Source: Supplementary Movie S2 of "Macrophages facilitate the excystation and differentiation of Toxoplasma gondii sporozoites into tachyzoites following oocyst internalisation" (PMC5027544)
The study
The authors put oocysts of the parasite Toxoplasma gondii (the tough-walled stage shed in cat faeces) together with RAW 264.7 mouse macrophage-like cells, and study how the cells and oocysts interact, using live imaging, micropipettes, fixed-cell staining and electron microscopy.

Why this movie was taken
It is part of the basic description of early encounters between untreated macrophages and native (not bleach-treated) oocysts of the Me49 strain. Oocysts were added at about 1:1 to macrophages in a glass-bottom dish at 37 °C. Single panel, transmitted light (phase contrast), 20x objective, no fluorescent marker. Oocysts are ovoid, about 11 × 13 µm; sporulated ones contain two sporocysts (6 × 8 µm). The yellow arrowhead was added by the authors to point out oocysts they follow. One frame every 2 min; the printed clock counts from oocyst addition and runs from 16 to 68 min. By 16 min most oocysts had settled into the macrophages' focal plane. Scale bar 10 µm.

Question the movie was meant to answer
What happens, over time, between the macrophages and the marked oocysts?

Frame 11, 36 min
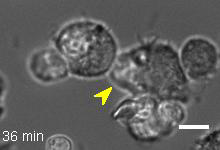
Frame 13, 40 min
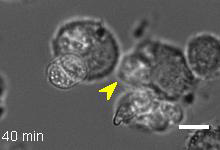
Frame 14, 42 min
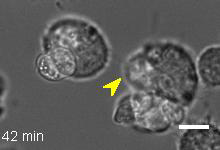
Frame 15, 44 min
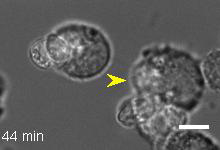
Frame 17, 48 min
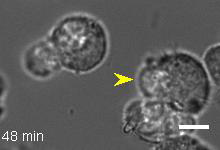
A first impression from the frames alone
An oocyst wall may buckle and partly spring back while gripped by a macrophage. Seen: at 34 min this body still has a smooth, thinly outlined oocyst contour. By 36 min that contour is replaced by a sharp, straight crease with a dark wedge beneath it. The edge becomes a hook at 40 min, opens into a smooth lobe with a thin sharp border at 42 min, is pointed at 46 min, loops at 48 min and is roughly rounded at 50 min. A sporocyst-like ring stays beside it at 38 min. Known: oocyst walls are considered stiff, so the notes preferred a macrophage ruffle. Inference: the edge is thinner and sharper than the other ruffled margins in this movie, lies where the oocyst contour was, and largely regains that contour. This would fit a shell dented by macrophage force, or one already weakened or leaking. Live wall deformation by an untreated macrophage would bear directly on how oocysts open. Ruffles remain a real alternative.

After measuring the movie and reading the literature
Sharp crease is probably a macrophage membrane fold
In one movie a sharp, changing edge appears over one parasite oocyst held by a macrophage, but similar sharp lines are later seen off that oocyst while its outline is smooth, so it is more likely a fold of the macrophage's membrane than a buckled shell; no membrane or wall label was used to prove it.

The decisive test, a membrane or actin marker together with a wall signal, does not exist for this movie. What follows is therefore an argument from shape and position in one oocyst.

The macrophage on the right holds two oocysts on its lower side. The left one looks smooth, with two sporocyst-like rings, until about 30-34 min. From 36 to 48 min, in 7 of 7 frames, a sharp line with a dark wedge sits at its outer end and changes from a straight edge to a hook, a lobe, a point and a loop. The first reader saw these shapes correctly.

Position argues that the line is not the shell. A smooth pale arc, separate from the line, is clear in 2 of 7 frames (44 and 48 min), partial in 4 and not separable in 1. At 50 min sharp lines run down the lower-left margin. At 52 and 54 min they lie over the neighbouring oocyst, while the left lobe is smooth. A fold in a shell should stay on that shell, although with 2-min gaps I infer that this is one moving structure. A second sharp structure lies elsewhere at 48-50 min, and Movie S4 shows thin curved macrophage extensions.

Measurements did not settle it. The wedge has the grey level of macrophage cytoplasm, but so does the same end at 54 min, after the line has gone. That fits a cytoplasm coat, or a turned and defocused oocyst, and does not identify the edge. Outline curvature overlaps with frames lacking the crease. Circle fits and a line filter failed their checks.

In all 107 frames of the other three movies, none of about 8 held oocysts shows a sharp, changing crease, though the S4 oocyst is slightly waisted. Nor do they show an exact match for the hooked fold.

The source paper describes pseudopods wrapping oocysts and says aspirated oocysts did not deform. It does report deformed oocysts in fixed cells at 4 and 24 h. A creased attached oocyst also appears when actin assembly is blocked, so creases in fixed cells need not reflect macrophage force.

I put a macrophage ruffle or pseudopod at about 80%, rotation and focus alone at 8%, and a dent in an intact or damaged shell at 10% in all. The crease is seen; its cause is untested. Wall buckling is not supported, and the likely explanation is ordinary engulfment.

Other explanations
1. Rotation and focus change of the oocyst alone, about 8%. For: the cluster turns at 34-36 min, the distal sporocyst disappears, and the grey level stays low at 54 min. Against: the loop outside the round contour at 48 min. It probably contributes. 
2. Reversible buckling of an intact wall by macrophage force, about 5%. For: position, and a smooth lobe later. Against: sharp lines off the oocyst at 52-54 min; 0 of about 8 held oocysts elsewhere creased; micropipette-held oocysts seen 'not to deform at all'; wall called rigid from AFM. 
3. A damaged or leaking wall that dents, about 5%. For: fixed oocysts collapse in this paper. Against: smooth body at 30-34 and again at 52-54 min; a leaking shell would not be expected to refill (inference). 
4. Attached debris, about 2%. For: debris drifts through. Against: continuous shape change.

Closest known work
Nearest opened: PMC5027544 (source): same cells and oocysts; live pseudopod wrapping and, in fixed cells, deformed oocysts at 4-24 h. It does not describe this edge or any live reversible crease. 
PMC7248298 (opened in part): same group, 2020; actin-dependent pseudopods around oocysts, wall called very rigid, blebbistatin does not stop uptake; contraction is only suggested as an opening factor. 
PMC7389338 (opened by keyword): review; wall rigid in AFM indentation. 
PMC8053999 (search opening only): macrophages fold Candida hyphae, a filament not a shell. 
PMC7948798 (search opening only): 3D imaging of phagocytic cups and the question of complement-receptor ruffles. 
PMC3710823 (AFM of the wall) could not be opened. 
Left as new on my reading: nothing beyond one unremarked example of a fold over an oocyst.

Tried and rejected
Grey level as an identity test: rejected, because the distal end stays at +3 at 54 min after the line has left. Outline curvature: rejected, because 32 and 56 min without the crease overlap the crease range. Circle fits: radius jumped from 3.6 to 12.2 µm as points landed on the arrow and neighbours. Dark thin-line filter: flagged compact lines in the cluster only at 36 and 52 min, missed the visible hook and loop, so it fails its positive control; also flagged 4 of 27 S3, 10 of 53 S4 and 0 of 27 S1 frames, not identified. Literature searches found no macrophage-driven oocyst buckling.

